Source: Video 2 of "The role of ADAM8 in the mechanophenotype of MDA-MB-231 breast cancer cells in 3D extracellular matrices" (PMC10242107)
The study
The authors compare human MDA-MB-231 breast cancer cells with ADAM8 knocked down by shRNA and scrambled-shRNA control cells, both in 3D collagen I gels. They test what the membrane protease ADAM8 does in invasion and in how cells displace the fibers around them, also using inhibitors and added matrix proteins.

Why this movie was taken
It is an example of the raw recordings used for the fiber displacement analysis. Cells were seeded on the gel, incubated for 24 h and imaged live by confocal laser scanning microscopy at 37°C. Red is the membrane dye Vybrant DiD, marking the cell; grey is transmitted light, showing the unlabelled matrix. Single panel, 25 frames; scale bar 20 µm. The frame interval is not stated. The file has no descriptive caption, so which cell line, treatment or gel composition is shown is unknown.

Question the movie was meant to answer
How do the cell and the surrounding matrix fibers behave over time, and does the matrix deform near the cell?

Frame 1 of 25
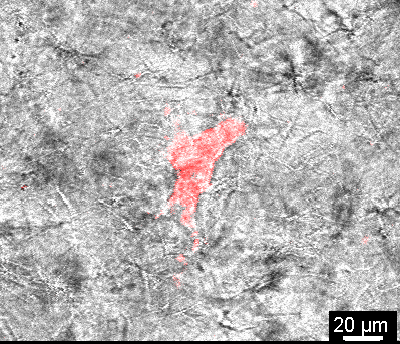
A single MDA-MB-231 breast cancer cell sits in a collagen I network about a day after seeding, its DiD-stained membrane set against unlabelled fibers that show only by transmitted-light contrast. In other work, these mesenchymal-type cells invade by pushing out actin-driven protrusions, gripping collagen through integrins and pulling with actomyosin. That traction draws fibers toward the cell, while surface proteases can cut or loosen the mesh. ADAM8 is a membrane metalloprotease-disintegrin that could affect both matrix cleavage and integrin-linked adhesion [PMC3927960]. The recording tests how far the cell moves its fibers, though whether this cell has ADAM8 knocked down is not stated.

The cell is already spread and polarized: its body is roughly 60 µm long, dividing at one end into a dense, blunt arm and a shorter, paler lobe with DiD specks beyond it, and narrowing to a forked process at the other. Beyond the narrow end, DiD-positive spots continue in a line for about another 30 µm, probably a thin process weaving through the optical section, or membrane left behind on fibers. Either arm may be the leading end, but one frame cannot settle direction. Short fibers lie close to the cell's flanks and more run through the surrounding gel; whether the cell is pulling on them requires later frames.

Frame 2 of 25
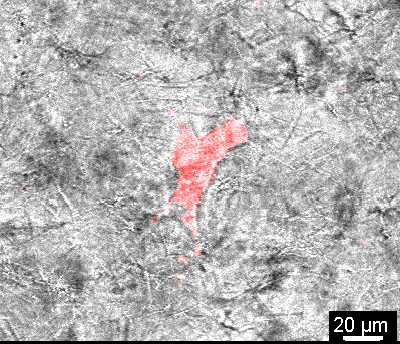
The cell is remodelling its edges without yet going anywhere. At its two-armed end the blunt arm stays about as long, while the paler, tapering arm narrows to a point with a sharper notch between them, probably as cortical actomyosin tightens the membrane there, though a slight focus change could also sharpen the notch.

At the opposite end, the main process of the fork reaches about 3 µm further, and the nearest DiD spot beyond it grows and sits slightly farther out. Membrane may be feeding into a thin process that runs partly outside the optical section. The fork's thin side branch has meanwhile faded to an isolated DiD spot, so it has retracted, broken or left the section.

At the waist, a small corner of the flank that met a bundle of fine fibers has pulled in by a few micrometres, leaving a smooth edge beside fibers that remain nearby. The cell may have released a weak adhesion there.

Distant fibers and spots shift slightly together, which is field drift; no clear pull of matrix toward the cell stands out from it.

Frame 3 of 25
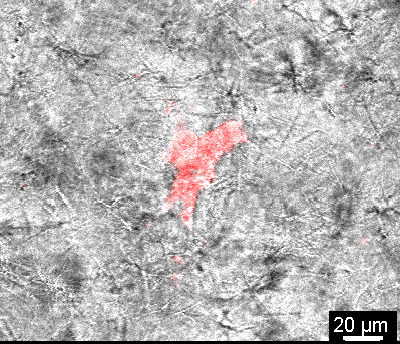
The cell regains contact with the waist fibers as its narrow end lets go, and the fibers respond slightly. At the flank beside the fiber bundle, where the corner had pulled in, the membrane bulges out about 4 µm into an angular point that meets the bundle. The release I suggested there was therefore brief or incomplete. Such points probably form where actin polymerization pushes membrane along collagen and integrins hold it. On the opposite flank, the fork's side branch extends again as a thin spike of a few micrometres.

The narrow end shortens by about 4 µm and the nearest DiD spot beyond it disappears, while the farther spots persist. The link may have retracted or left the section, so whether those spots belong to a living process remains open. The blunt arm's tip turns more angular without a clear advance.

After allowing for field drift, the bundle shifts by about 0.4 µm along the flank, away from the narrow end and toward the blunt arm, while distant fibers stay within about 0.1 µm. The shift could be a small pull from the renewed contact, or elastic recoil as the narrow end releases tension; relaxation of fibers after rear detachment is known in bladder cancer cells [PMC9098560].

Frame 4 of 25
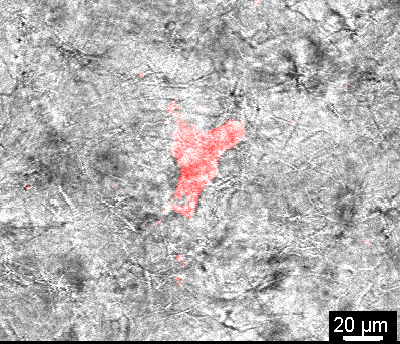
The cell is shortening and squaring off its narrow end. The pointed tip has drawn back about 5 µm, and membrane now spans part of the gap between it and the neighbouring spike, giving a blunt edge around a small DiD-poor patch. Probably actomyosin is retracting the process while membrane and cytoplasm fill in beside it. The patch could be a fiber or pocket the cell has wrapped around, or simply membrane outside the optical section.

The spike is paler, with a separate DiD spot beyond its end, so it may be thinning or tilting out of focus. At the other end, the blunt arm's tip rounds and draws back slightly, so neither end is advancing.

The distant DiD spots do not follow the retracting tip. This favours membrane left on the matrix over a taut process, although a slack process remains possible.

The fiber bundle beside the waist moves only with the field drift, so this retraction does not visibly drag it.

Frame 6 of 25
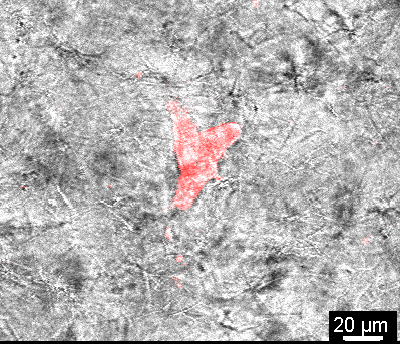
The cell is putting membrane into its tapering arm while withdrawing the opposite, narrow end, so it looks more strongly polarized. Faint DiD speckles already lay beyond this arm; they now merge with it into a continuous process, roughly 8 µm longer. The arm has probably thickened along an existing thin extension, though tilting into the optical section would look similar. Its outer flank has lost its angular bulge and straightened, as expected of a cortex under tension between anchored points. The blunt arm holds or draws back slightly, making the tapering arm the better candidate for the front.

The narrow end shortens by about 4 µm, its DiD-poor patch fills in, and its spike nearly disappears. A brighter DiD spot appears beyond it, so a living process or retraction fiber passing through the section is again plausible, contrary to my leaning toward abandoned membrane.

At the waist, the cell sends a small point into the fiber bundle, first seen as a separate spot and then joined to the body. The bundle shows no clear pull beyond drift.

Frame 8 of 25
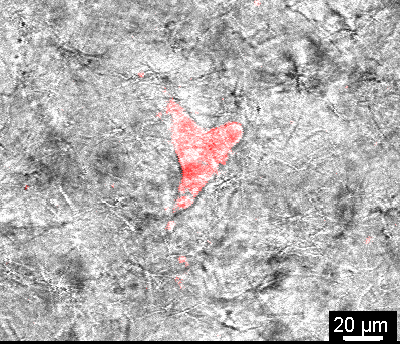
The cell is letting go of the fiber bundle at its waist and drawing its outline taut. The small point that reached into the bundle thins to a speck and then disappears, leaving a straighter flank from the narrow end toward the blunt arm, with only a small ruffle nearer that arm. The probe was therefore short-lived, probably because its adhesions never matured enough to resist cortical tension. Freed of it, the bundle looks straighter but has not clearly moved beyond drift, so a small relaxation and a focus change remain equally possible.

The narrow end sharpens from a blunt edge to a point aimed at the nearest DiD spot, which moves steadily about 4 µm toward the cell while the farther spots stay put. This favours at least that spot being part of a tethered process under retraction, rather than abandoned membrane.

The tapering arm widens at its base without clear tip advance, so the cell is filling this arm rather than migrating along it.

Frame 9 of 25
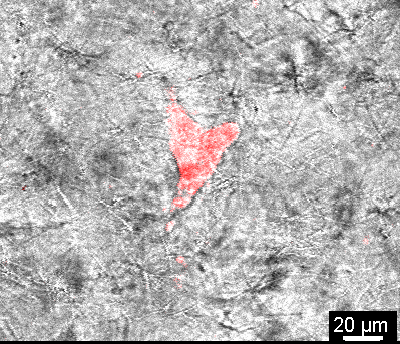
The cell is committing its activity to the tapering arm and quieting its other edges. Beyond this arm's tip, where there had been only scattered DiD specks, a faint, narrow extension now reaches about 6 µm further toward the fibers ahead. The arm's outer flank also fills out slightly, taking in the space where a separate speck lay. The cell is probably pushing a thin actin-driven process along the matrix, though one tilting into the optical section would look similar. This gives the first hint of tip advance since the arm began widening.

The ruffle near the blunt arm has been absorbed, leaving that flank smooth, and the arm's tip draws back by about 1 µm, which is barely above drift. At the narrow end, the nearest DiD spot stops approaching, so any retraction there has paused.

The fiber bundle beside the waist now shows as several short, parallel strands, but a focus change could do this, and the fibers show no clear pull toward the cell.

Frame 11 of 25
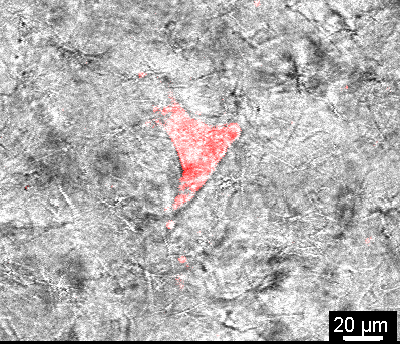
The cell is turning its tapering arm into a broader, branching front that reaches sideways. The faint extension ahead of the arm largely fades, leaving only a short stub, so the tip advance I suggested was not sustained. Meanwhile DiD specks appear beside the arm's outer edge, then partly join it as irregular fingers reaching roughly 8–10 µm outward. Actin-driven protrusion has probably shifted to a new site, with several thin processes testing gaps and fibers, though some could be existing processes entering the optical section.

The notch between the two arms becomes shallower as membrane fills it, and the outer flank draws into a smooth slant leading to the new fingers, consistent with cortical tension along an edge held at both ends. The blunt arm's tip holds its place. The narrow end sharpens slightly, but its nearest DiD spot barely approaches, so retraction there remains paused.

The waist's fiber bundle changes appearance without moving toward the cell; vigorous probing still produces no clear matrix pull.

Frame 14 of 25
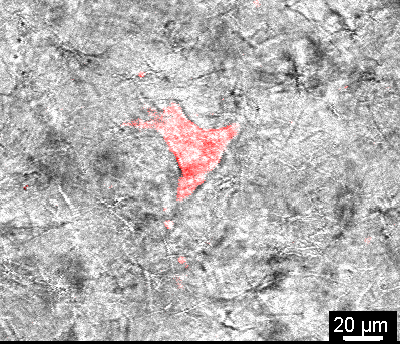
The cell is building a lateral process from the fingers on its tapering arm, while shortening its narrow end. The fingers first thin to a few DiD specks, then spread as a ragged fan, and finally gather into a pointed process reaching nearly 20 µm from the arm. Its tip meets the end of a fiber already lying there, so the cell is probably extending actin-driven membrane toward a foothold, with weaker fingers drawn in or merged.

The narrow end pulls back about 4 µm and loses its DiD-poor gaps, but the nearest spot stays put and the gap widens. This weakens my case for a taut process linking them; a slack tether or membrane left on the matrix now fits better. The waist flank bulges outward and stays rounded, perhaps taking up cytoplasm from the retracting end, while the blunt arm's tip narrows and pales.

Neither the fiber at the new tip nor the waist bundle shifts clearly, so contact has not yet become visible pulling.

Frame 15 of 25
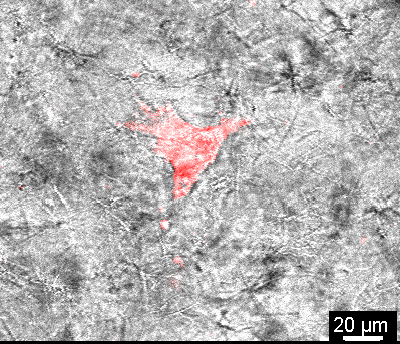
The cell has reactivated its blunt arm, so it now extends on two sides at once. The arm's pale, narrowed tip has become a slender process about 8 µm longer after allowing for field drift, making this arm's largest clear advance so far. The narrowing I noted last time was therefore probably a transition to protrusion rather than loss of the arm. Actin assembly probably drives it outward through the mesh, although an existing process entering the optical section would look similar.

At the tapering arm, the original tip fades and draws in slightly while the lateral process holds its reach and spreads into a ragged fan. The flank below it bulges about 5 µm, probably as membrane and cytoplasm fill in behind. The opposite waist flank flattens, and the narrow end keeps its position. The cell is thus redistributing itself between rival fronts rather than migrating clearly.

Nearby fibers show no convincing movement toward the cell beyond drift, so this new protrusion is not yet visibly loading the matrix.

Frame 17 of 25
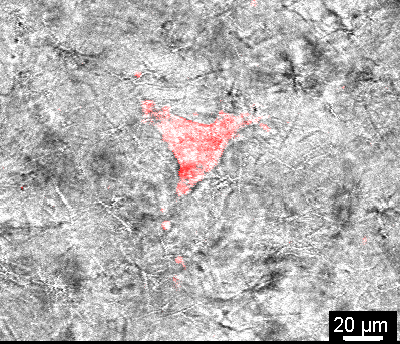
The cell abandons its lateral foothold and shifts its advance to the blunt arm. The lateral process draws in by about 10 µm, mostly early in the interval, and the bulging flank below it collapses to a smooth, taut edge. That contact was therefore probably too weak to resist actomyosin contraction once its adhesions let go. A neighbouring prong of the same ragged fan takes its place: it first shows as a thin process with little DiD, then gathers into a small DiD-positive knob about 10 µm beside the tapering arm's original tip, which is left as a low bump. The knob may be a new anchor, or membrane collected as the fan collapses.

Meanwhile the blunt arm widens at its base, and patches of DiD appear about 8 µm beyond its former tip, probably a thin process leaving and re-entering the optical section. The narrow end shortens by 2–3 µm, widening the gap to its still nearest spot. The blunt arm is now the better candidate for the front, contrary to my earlier choice.

The fiber the process had met shows no clear movement as the cell withdraws. Near the waist, a fine strand now appears to link the flank and bundle; focus could reveal it, and no pull is clear.

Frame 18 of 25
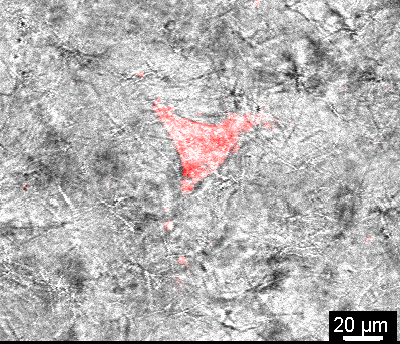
The cell is shifting its mass toward the blunt arm and letting its rival front go. After allowing for field drift, the tapering arm shortens by about 4–5 µm and its terminal knob shrinks to a narrow, ragged tip, so if the knob was an anchor, it is giving way. The flank below it is drawn in by 2–3 µm, probably by actomyosin tension.

Opposite, the blunt arm fills with more continuous DiD-stained membrane, while the patches beyond it stay put. The cell is therefore reinforcing existing ground rather than advancing its tip. The flank below that arm moves outward by about 2 µm with a small new protrusion, and the narrow end rounds and draws in by only about 1 µm. Together these shifts are the best hint yet of directed body movement, though still small.

The strand from the waist flank to the fiber bundle appears sharper, supporting contact, but the bundle moves only with drift, so no measurable pull shows.

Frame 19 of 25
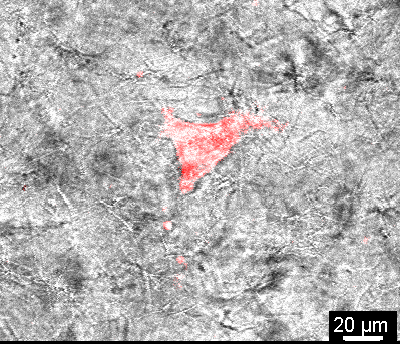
The cell is pulling in its losing arm while extending the opposite one, strengthening the case for the blunt arm as its front. After allowing for drift, the tapering arm's tip draws back by about 7 µm, leaving a short, forked stub; its remaining anchorage has probably yielded to actomyosin tension. Just below, the flank pushes out about 4 µm as a ragged bulge beside a fiber. The retracting arm may be emptying membrane and cytoplasm into it, or actin may be driving a new sideways probe.

Meanwhile, the blunt arm's separate patches join into a nearly continuous process reaching about 5 µm further. The cell is therefore advancing here again, though the process may also be settling into the optical section. The small protrusion below that arm disappears, so it was transient. The narrow end barely moves, and the body has not followed yet.

The strand from the waist flank fades, weakening my case for lasting contact, and nearby fibers show no clear pull or recoil beyond drift.

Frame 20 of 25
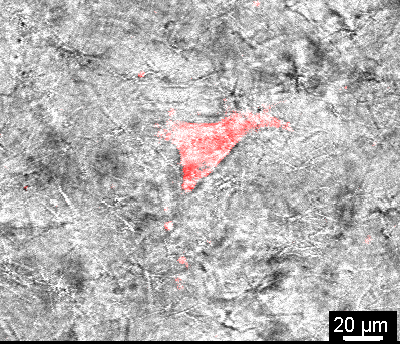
The cell is branching its blunt arm while giving up the old tip of its tapering arm, which further supports the blunt arm as the front. From that arm's upper edge, where only a few DiD specks lay before, a faint, straight process now reaches about 10 µm into the gel, diverging from the main tip. It is probably an actin-driven, filopodium-like probe following a fiber or gap, although it could have tilted into the optical section. The main tip gains only 1–2 µm beyond drift, so the cell is testing a second direction more than advancing.

On the losing side, the forked stub fades to an isolated DiD spot above a now smooth edge, consistent with retraction leaving a thin link or membrane behind. The ragged bulge below persists, so a small sideways probe remains active. The flank between the narrow end and blunt arm straightens, probably under cortical tension, while the narrow end barely moves.

As membrane reaches a dark particle lodged in the mesh at the new branch's base, the particle shifts about 0.4 µm outward, away from the cell body. The protrusion is probably pushing its immediate surroundings or carrying the particle along; fibers farther ahead of the branch move only with drift.

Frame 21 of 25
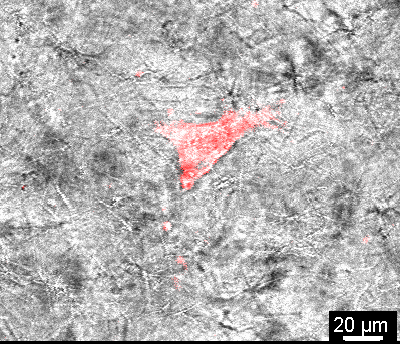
The cell is splitting the tip of its blunt arm into several thin prongs instead of pushing it forward as one front. The main tip, compact one frame ago, now frays around a DiD-poor gap crossed by fine, fiber-like strands and sits about 2 µm further back after allowing for drift. Membrane is probably parting around collagen there, although a slight tilt out of the optical section could also thin it. The upper branch keeps its reach: its faint line is replaced by a DiD spot near its end, and membrane fills in at its base, so this probe is being reinforced rather than lengthened.

The tapering arm recovers a little. Its ragged sideways bulge gathers into a pointed process with a smoother lower flank but gains only about 1 µm, so I wrote this side off as the losing one too soon. The narrow end hardly moves, which leaves the cell held between rival fronts.

Fibers by both arms show no clear pull beyond drift.

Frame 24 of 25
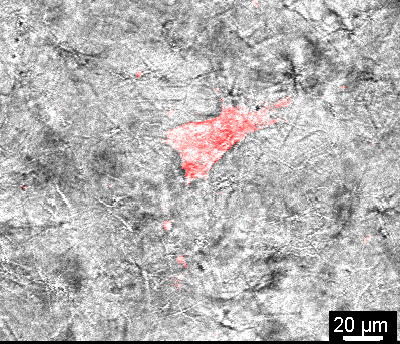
The cell is withdrawing both ends opposite its blunt arm while sorting that arm's frayed tip into a clear fork, which restores the case for this arm as the front. The tapering arm's pointed process is drawn in progressively by about 4–5 µm to a blunt corner, so the recovery I noted did not last. The narrow end shortens by about 4–5 µm and squares off, probably through actomyosin contraction as adhesions release, with its DiD-poor gap largely filling in. Its nearest spot stays behind, which again favours membrane left on the matrix or a slack tether.

On the blunt arm, the upper prong fades and returns before reaching about 4 µm further, while the lower one retracts by a similar amount; focus may contribute. A thin new probe, 8–10 µm long, rises from the arm's base beside a dark fiber cluster.

That cluster and the waist bundle show no clear displacement. The dark particle at the upper prong's base, however, moves about another 0.6 µm in the direction this prong extends, now roughly 1 µm from where it lay before membrane reached it. The growing front therefore disturbs the mesh it touches, though the particle may simply be stuck to the cell.

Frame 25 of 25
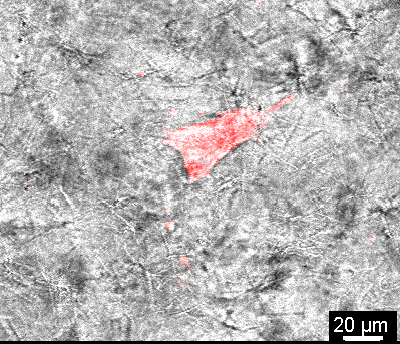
The cell resolves its forked front into a single process. The blunt arm's upper prong becomes a slender, straight, more continuous DiD-positive rod that keeps its reach, while the lower prong withdraws by roughly 8–10 µm, leaving only specks ahead of a ragged edge. Probably the upper prong is better anchored, and contractility draws in its weaker neighbour, though a small tilt could help hide the lower one.

The thin probe at the arm's base is also lost, leaving a smooth flank, so it was short-lived. The narrow end rounds but holds its position to within about 1 µm, and its nearest spot stays behind, while the tapering arm gains about 2 µm at most.

The fiber cluster beside the lost probe moves only with drift, without visible recoil. The dark particle at the front instead slips back about 0.6 µm toward the cell body as the lower prong withdraws, as expected if the mesh there springs back or the particle is drawn with the membrane. The movie thus ends with a cell that has repeatedly tested, kept and abandoned protrusions; it deformed the matrix only slightly, by a few tenths of a micrometre beside the waist and about 1 µm at one particle touching the front.

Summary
An MDA-MB-231 cell in collagen appears to move by competition between protrusions. Probably actin polymerization extends them, integrin adhesions hold some, and actomyosin withdraws the rest; none of these molecules is labelled. The frame interval is unknown, so times are frame numbers.

In frames 1–6 the cell built up its tapering arm while the narrow end shortened. By frame 14 that arm had grown a lateral process nearly 20 µm long, which was largely withdrawn by frame 17. The blunt arm reactivated at frame 15, branched at 20, frayed and forked at 21–24, and resolved into one slender process at 25.

Single intervals understate the net result. Allowing for drift, between frames 1 and 25 the narrow end retracted about 22 µm, the blunt arm's tip ended about 25 µm further out, and the body's center shifted about 15 µm the same way. The cell therefore repolarized and moved modestly, with the narrow end becoming the rear.

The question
This movie answers it in part. The cell repeatedly extends, branches and withdraws protrusions (frames 6, 14, 19, 25), with net displacement toward the blunt arm. The matrix does deform near the cell, but weakly. After drift correction, distant fibers stay within about 0.15 µm. The waist bundle steps about 0.4 µm along the flank, away from the narrow end, between frames 2 and 3, then stays displaced through frame 25. Fibers beside the retracting narrow end creep about 0.2 µm away from it, mostly by frame 14. Both fit relaxation behind a detaching rear, as reported for bladder cancer cells [PMC9098560], though a small pull on the bundle is possible. At the front, a dark particle in the mesh moves about 1 µm outward as membrane surrounds it (frames 19–24) and slips partly back at 25, suggesting a local push or attachment to the cell. The fiber met by the lateral process gives no conclusive displacement. The companion recordings show a wide range: fibers near the cell move by more than a micrometre in Video 3, but by only a few tenths in Video 1; their conditions are not known here either. Motion out of plane could be missed, and deformation made during the earlier 24 h is invisible without a relaxed reference. ADAM8's role cannot be judged, because the condition is unknown.

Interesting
First, DiD-positive spots persist in a line behind the narrow end. The nearest approaches the cell by about 4 µm in frames 6–8, then stays put while the gap widens to roughly 25 µm. It may be membrane shed from a retracting process. At about 4–5 µm across it looks larger than typical migrasomes, 0.5–3 µm [PMC9786993], so a cell fragment or bleb is at least as likely. Confidence in its being stationary is high; in its identity, low. Z-stacks, tetraspanin-4 labelling and electron microscopy would test this.

Second, a DiD-dense zone at the waist stays in place through frame 22 while the narrow end retracts to it, then weakens near the rear. It may be internalized membrane or a thick region near the nucleus, limiting passage through the mesh. Confidence is high for position, low for cause. Nuclear and endosomal markers with 3D imaging would help.

Third, the blunt arm lengthens about 9 µm at frame 15, one frame before the lateral process collapses at 16. If the two compete for actin or membrane tension, the new front came first and the collapse followed, rather than the collapse freeing the front. Confidence is low from one cell. Tension and actin reporters, or laser ablation of one arm, could test it.

